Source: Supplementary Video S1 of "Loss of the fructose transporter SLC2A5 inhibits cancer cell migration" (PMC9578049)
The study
The authors use CRISPR/Cas9 to inactivate the gene for the fructose transporter SLC2A5 (GLUT5) in human cancer cell lines, and compare edited and parental cells in culture and in chick embryo, mouse and zebrafish models.

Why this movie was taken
It accompanies the chick chorioallantoic membrane (CAM) experiment. Human HT1080 fibrosarcoma cells expressing tdTomato (red, marks the cancer cells) were injected intravenously into day-10 chick embryos kept outside the shell, and imaged in the living CAM. Grey shows the CAM vasculature (colour code taken from another figure of the paper; the vessel label is not stated). Two panels, labelled in the frames: left, HT1080tdT (parental); right, HT1080tdT-ε2A5 (SLC2A5 edited). The paper calls it a time-lapse; coverslips for time-lapse imaging were applied by 24 h after injection. Frame interval, duration and scale are not given. Vessels look different in the first and last frames, so a change of focal plane or display cannot be excluded.

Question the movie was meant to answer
Do cells with and without an intact SLC2A5 gene differ in shape, in position relative to vessels, or in movement?

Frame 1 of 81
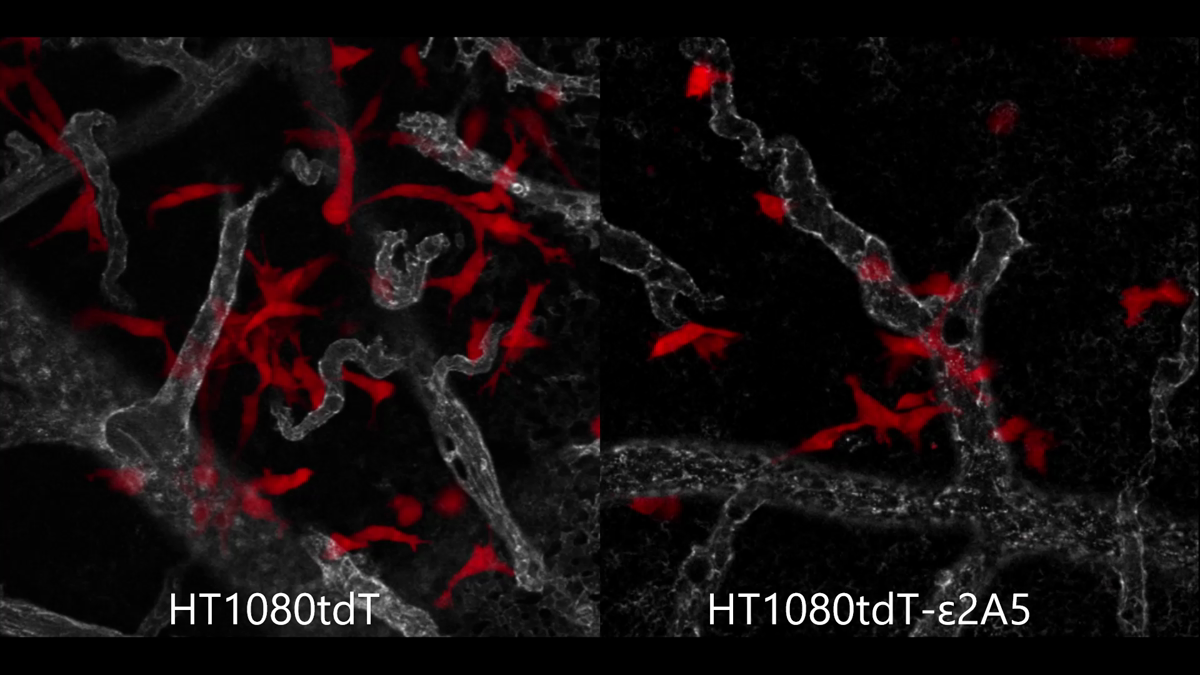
Human HT1080 fibrosarcoma cells, marked by tdTomato, have lodged in the chorioallantoic membrane, the chick embryo's vascularised respiratory membrane. Cells injected into a vein are carried here by blood flow; in earlier CAM work, such cells arrest in small vessels, push between endothelial cells and enter the collagen-rich stroma, where HT1080 cells crawl by actin-driven protrusion, adhesion and rear contraction, often along vessels. GLUT5 is a facilitative transporter that admits fructose, a possible carbon source for this work. The experiment asks whether disrupting its gene alters cell shape, position relative to vessels or movement.

In both fields many cells already appear to lie outside vessel lumens, so arrest and probably much of the exit preceded this frame. Parental cells are mostly elongated or branched, with tapering processes reaching through the stroma between vessels, a polarised shape suited to mesenchymal migration; a few are round. Edited cells are fewer here and many are more compact, several clustered on or beside a branching vessel, yet some still extend protrusions, so they have not lost the ability to spread. Overlap in the image cannot settle whether those cells are inside, on or beneath the vessel. Different local seeding or vessel layout could also explain the contrast, and one frame says nothing about motility.

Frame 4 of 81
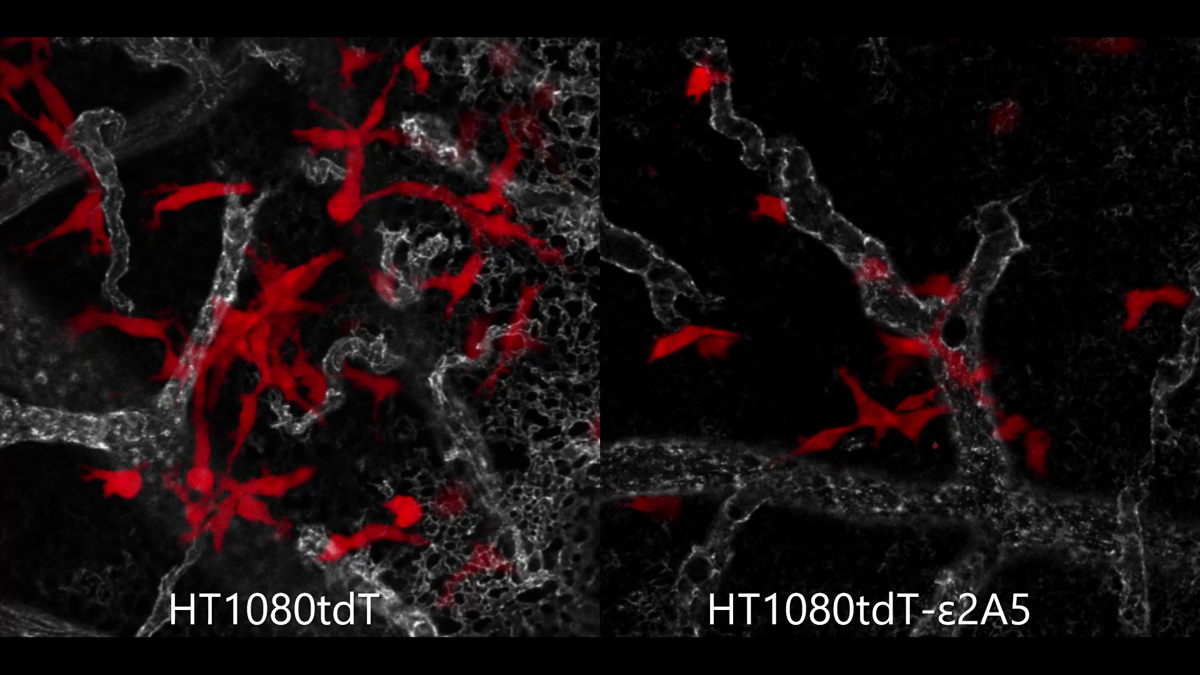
The parental cells largely hold their positions over this interval. Most of the apparent change comes from a different optical depth, because the honeycomb capillary plexus, which in the CAM lies just beneath the surface epithelium, has come into view while the larger vessels are cut at another level. These cells therefore probably occupy the stroma close under the plexus, near the vessels that feed and drain it.

Cells that were dim over the large lower vessel now resolve as brighter bodies with branching arms, and one round body appears continuous with a long process running beside the upright vessel. Some parental cells I called round may thus be parts of elongated cells. Their fuller outlines are not evidence of new growth.

The edited field stays at nearly the same depth, so it is the cleaner test: cell bodies stay put beside the branching vessel, with only slight reshaping of their edges and arms. Neither population shows clear net migration yet, so a motility difference remains untested.

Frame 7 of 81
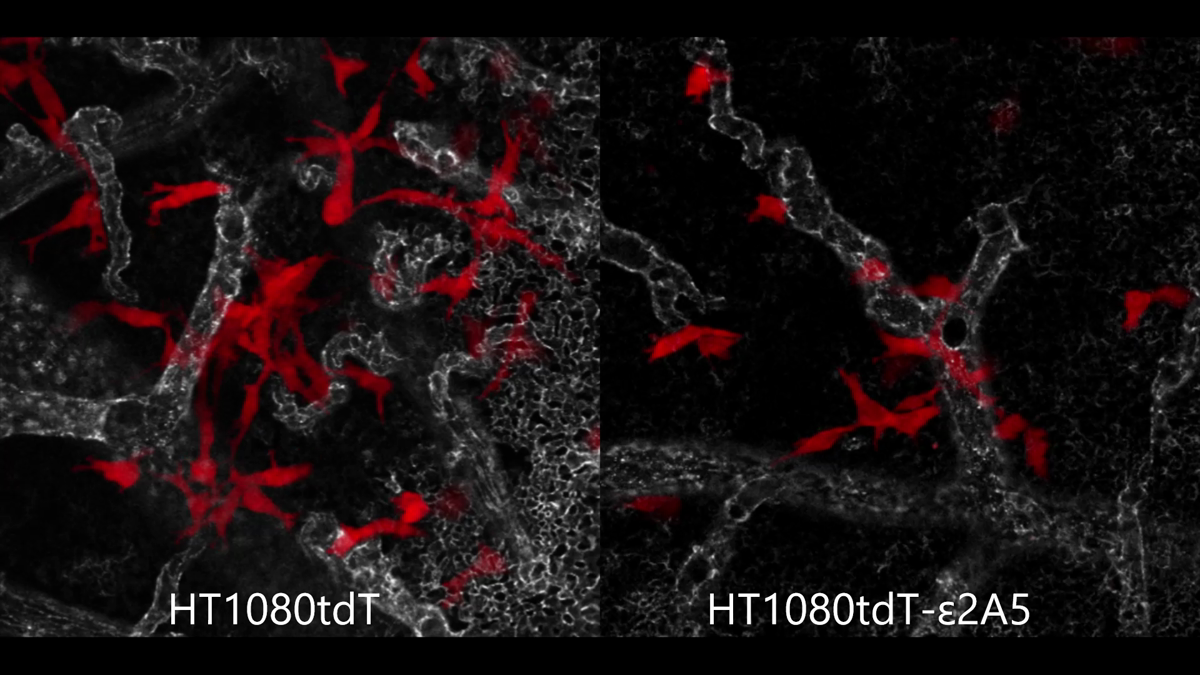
The parental cells stay anchored around the upright vessel, with no clear net migration. That vessel's wall now resolves as two sharp margins around a darker lumen, while the tdTomato signal crossing it stays dim and blurred. A cell process therefore probably passes over or under the vessel on its outer face, linking the cells on its two sides. This would fit cells that have left the circulation and use the vessel's outer surface as a substrate, though overlap alone cannot prove it. The rounded cell below the vessel junction now looks more angular, with a tapering arm; that could be slight spreading, or a different slice through the same cell.

The edited cells also keep their places and branched or compact outlines. Fine capillary texture becomes slightly more visible around them while part of the large vessel fades, so this field's slice has now begun to shift too. Stationary bodies in both populations offer no evidence yet for a motility difference.

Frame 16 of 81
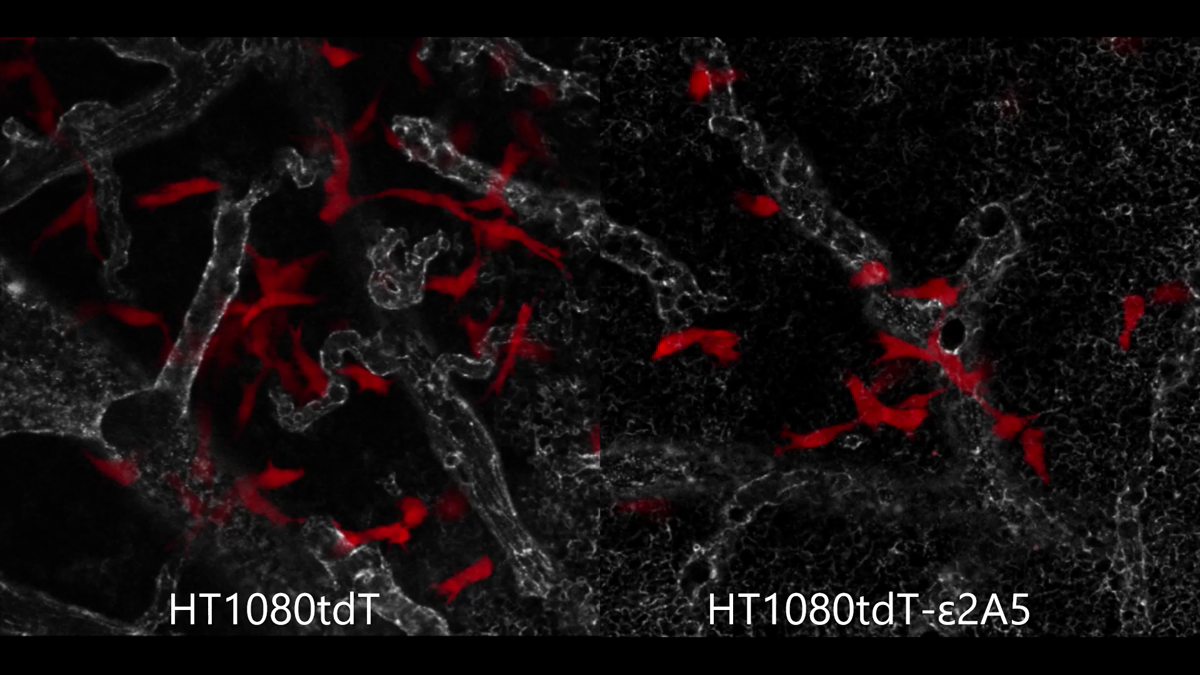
The parental cells stay in place but some remodel their arms. A forked cell near the tip of the upright vessel becomes a plain spindle, and a cell beside a looping small vessel loses its downward arm early, before the largest change in view. These changes could be protrusions retracting, as in cells that probe the matrix without advancing, though thin arms can also drop out of the optical slice.

Late in the interval the slice probably moves deeper: the plexus has largely gone, and the looping vessel joins a larger trunk, consistent with a short branch linking stromal vessels to the plexus. The upright vessel's lumen is mostly free of tdTomato, and the signal crossing it has weakened, supporting processes outside the wall.

Most edited cells remain around their vessel. The one beside its upper stretch began against the wall; it now smooths its outline and its bulk shifts outward by about a quarter of its length, as if its hold on the wall were loosening. Near the far vessel, two edited bodies that looked joined come apart, as two touching cells or a thinning bridge would. Plexus texture increases here, so the fields drift to different depths and shapes cannot be compared directly. Neither population shows clear net migration.

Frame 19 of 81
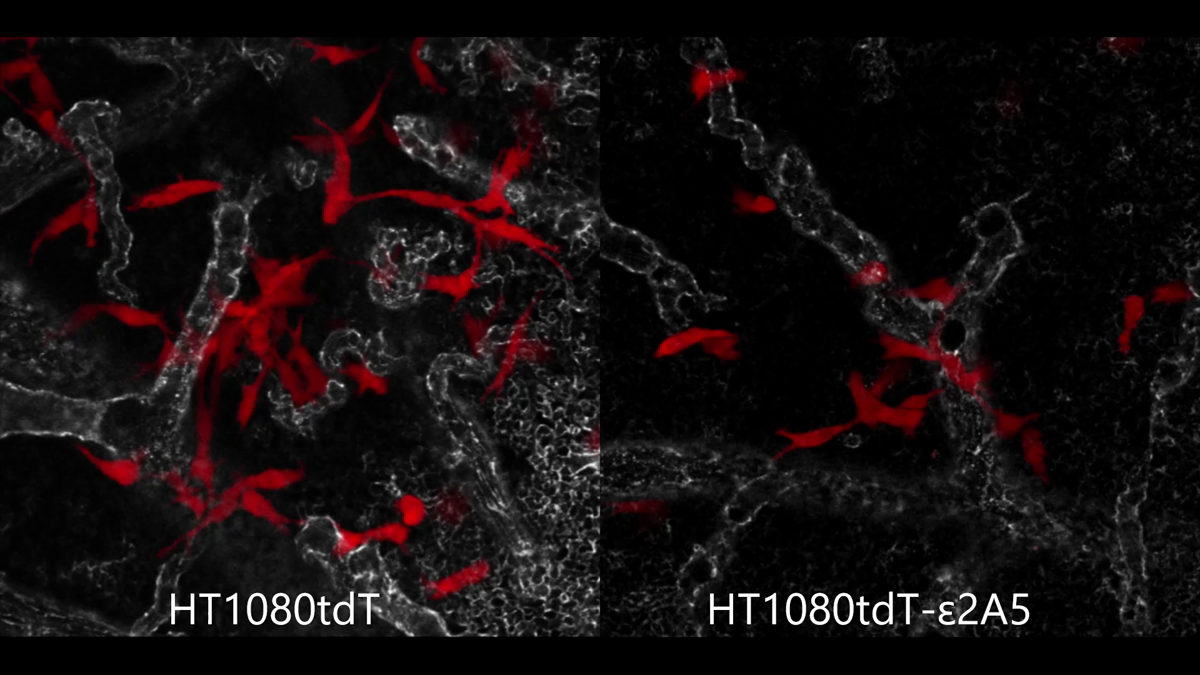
The parental cells keep their places, and their apparent gain in arms is mostly recovery of processes already there. Plexus honeycomb returns beside the large trunk, whose link to the looping vessel drops out, so the slice has probably moved back toward the surface. Long strands beside the upright vessel brighten again and reach the cells below it, as a persistent network would, rather than one that retracted and regrew. tdTomato crossing that vessel also strengthens as its wall replaces its clear lumen, which fits processes on the outer, surface-facing side.

The star-shaped cell again shows a fine thread toward the coiled capillary tuft. A similar thread was visible before the slice went deep, so it is a standing process that has come back into view, not a new protrusion. The spindle and the cell beside the looping vessel have not regained their lost arms, modestly favouring real retraction.

Most edited cells also stay around their vessel while plexus texture fades, so depth shifts oppositely there. The edited cell beside the upper stretch draws a little further off the wall, stretched outward with a dim outer end, probably because that end adheres to the stroma. Neither population shows clear net migration.

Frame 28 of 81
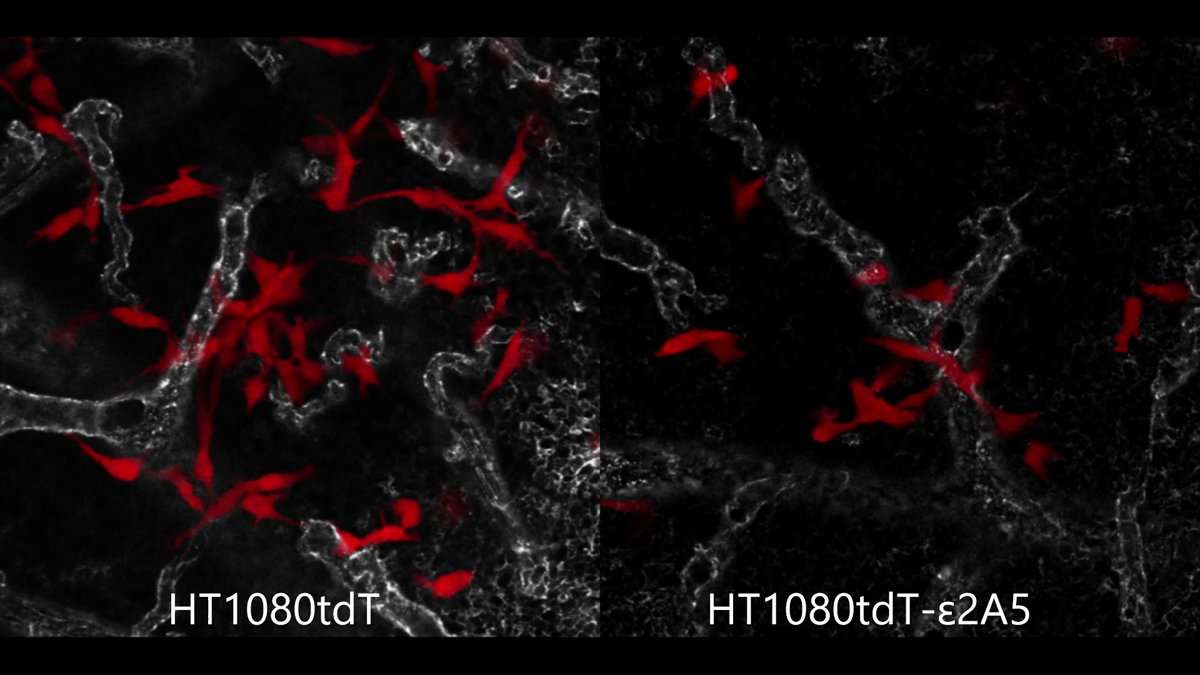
Cells in both populations remodel, and one edited cell lets go of its vessel. The cell beside the upper vessel draws away until about two-thirds of its length from its starting place, dimming as if it sinks deeper into the stroma, then points an arm back toward the vessel. Above it, another edited cell that spans a narrow vessel pushes a bright bulb out on the far side. Shape change and local crawling are clearly not lost with SLC2A5 editing.

The long arm pointing away from the branching vessel also shortens and ends as a blunt knob. That arm carries a swelling as wide as a cell body, joined by a narrow neck, so it is probably a second spindle-shaped cell contracting as its outer adhesions release, although a retracting process is possible.

Among parental cells, a spindle-shaped cell in the group above the narrow side vessel shortens into a teardrop. The spindle near the upright vessel's tip becomes forked again, as if probing the matrix. The brick-shaped cell at the lower edge contracts into an oval and shifts slightly, probably by pulling in its rear. The thread toward the capillary tuft persists as the plexus signal varies, favouring a genuine process.

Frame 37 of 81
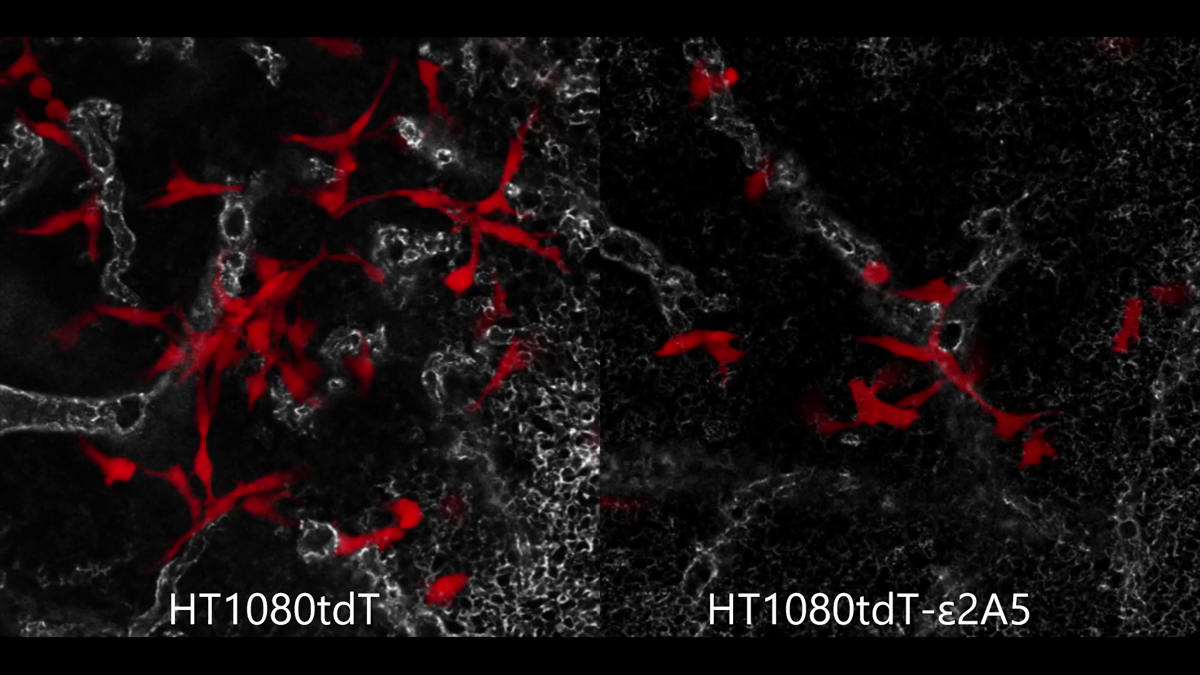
A parental cell has probably divided. In the group above the narrow side vessel, the teardrop-shaped cell becomes a bright sphere and then gives way to two equal round bodies side by side. Mitosis would do this: the cell stiffens and rounds, then an actomyosin ring pinches it in two. Chromosomes are unlabelled, but the preceding rounding of one cell argues against two cells overlapping. A second parental cell, near the coiled capillary tuft, pulls in its arms and rounds into a bright drop on a thin stalk, as cells entering mitosis do, keeping retraction fibres (PMC7614879).

The edited cell beside the upper vessel returns, climbing along the wall until its tip reaches the join with the narrower segment. This is probably short-range crawling on the vessel's outer face. The edited cell below the branch point lengthens its outward arm. The knob beside the branching vessel blurs into a dim patch, as a cell body leaving the focal plane would.

The process reaching the tuft ends in a clear bulb. Lower down, a vessel appears as a ring with a lumen free of tdTomato and a parental cell pressed against its outside, supporting extravascular attachment there. A difference in net migration is still not shown.

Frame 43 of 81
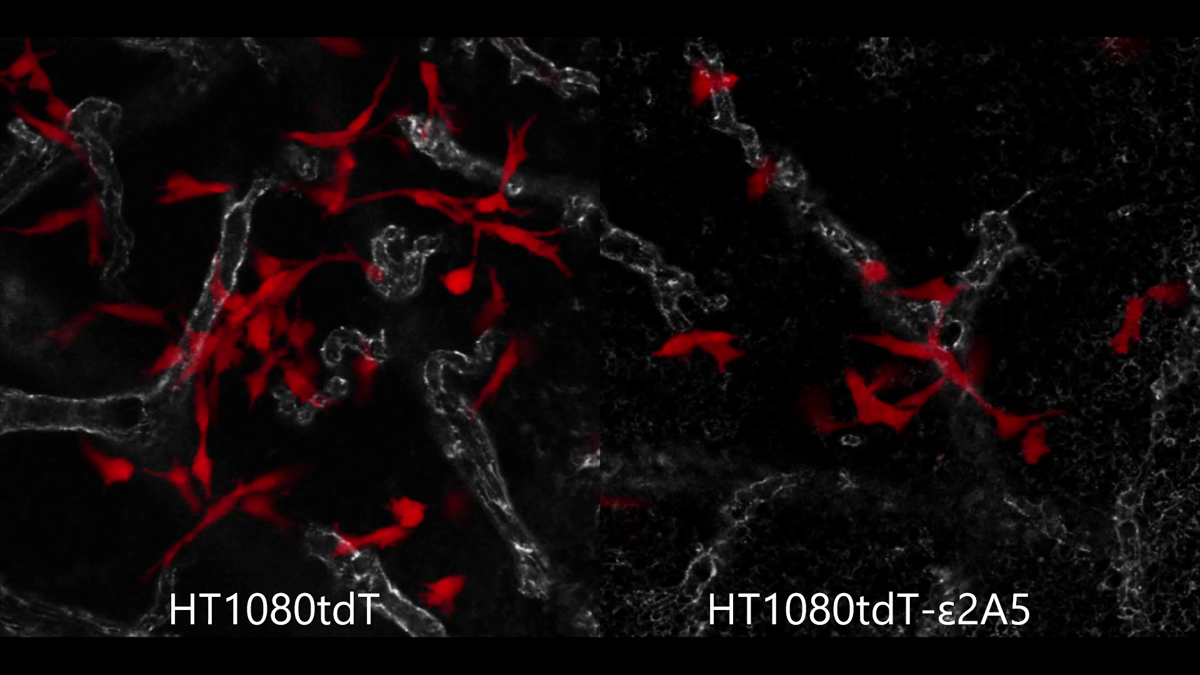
The probable parental daughters above the narrow side vessel begin to respread: the upper one flattens against its neighbour and the lower one loses its sphere shape, as cells do when adhesion returns after mitosis. The second rounded parental cell, near the capillary tuft, stays round on its thin stalk.

Other parental cells hold their places while the optical slice drops abruptly below the plexus, late in the interval. The honeycomb vanishes and the looping vessel again continues into a long trunk, so this is the same vascular tree seen deeper, not capillary loss. Most tdTomato cells persist across that drop, so they probably have real thickness and span the stroma between plexus and supplying vessels. The cell beside the former ring now overlaps the wall of that vessel, cut lengthwise; its tip could lie over, under or within the wall.

In the edited field, where depth changes less, the isolated cell left of the branching vessel shortens its downward arm progressively, probably by retraction. The star-like cell below the branch point sharpens its points, and its neighbour across the vessel extends a longer outward arm. Neither population shows clear net migration.

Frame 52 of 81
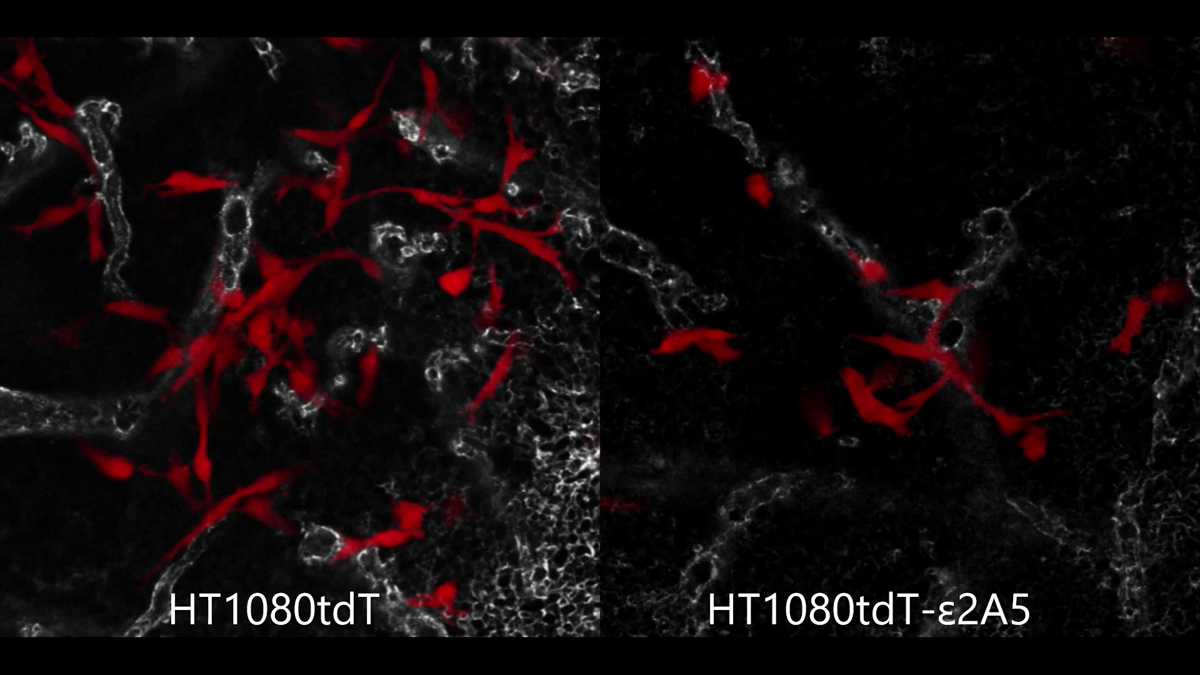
The two probable parental daughters above the narrow side vessel flatten and elongate end to end along roughly the line their mother occupied, with a small arm probing sideways early on. In cultured cells, daughters likewise respread along retraction fibres into the mother's footprint (PMC7614879), so this strengthens the case for division. The rounded cell near the capillary tuft stays round and bright.

The optical slice rises back to the plexus early in the interval and then stays nearly level. Other parental cells show almost no displacement over that stretch, apart from the lower-edge cell, which creeps slightly and sprouts arms. The lower vessel is again a ring with a clear lumen, and the same cell's tapered end meets its outer wall, which restores some support for extravascular attachment.

In the edited field, the star-like cell below the branch point smooths into a bent, blunter shape, probably drawing in its points, and its neck to the dim body beside it is lost, as if two cells had separated. The cell beside the upper vessel slides back down the wall, and the cell spanning the narrow vessel has drawn in its far-side bulb. A cell above the branch gains a dim extension along the wall. No difference in net migration emerges.

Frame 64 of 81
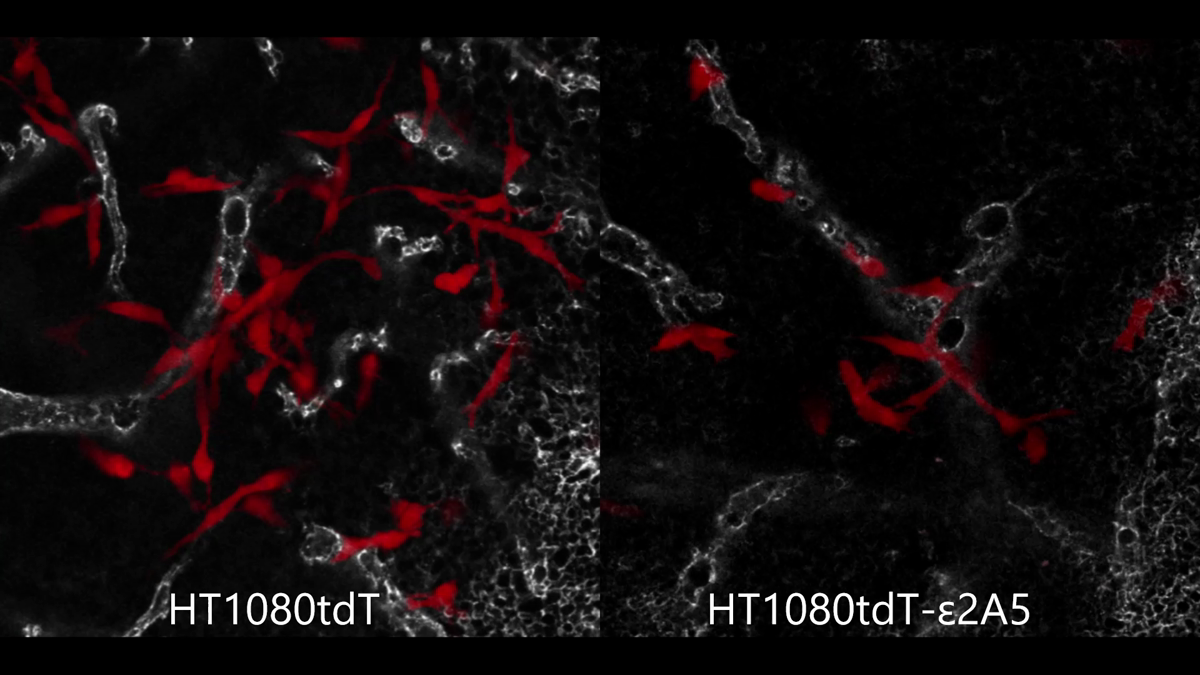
A second parental cell has very probably divided. The cell near the capillary tuft, already rounded into a single bright drop, splits early in the interval into two round bodies while the plexus around it barely changes. Its area is conserved across the split, as cytokinesis predicts, and its earlier rounding makes two overlapping cells unlikely. The pair then draws close again and flattens slightly, as daughters do when they re-attach. Chromosomes are unlabelled, and two parental divisions against none seen in the smaller edited group cannot show that editing alters proliferation.

The vessels themselves now change. A narrow parental side vessel thins by about a fifth, straightens and brightens along its wall, and it goes on thinning as plexus texture surges and fades, so focus alone explains it poorly. Reduced perfusion or constriction is a possible cause.

In the edited field, the cell beside the upper vessel stretches from a compact body into a short rod whose tip overlaps the wall. The cell above the branch also lengthens along the vessel into two lobes, supporting the extension I suspected. Both probably use the wall for adhesion. Other cells in both populations largely hold position.

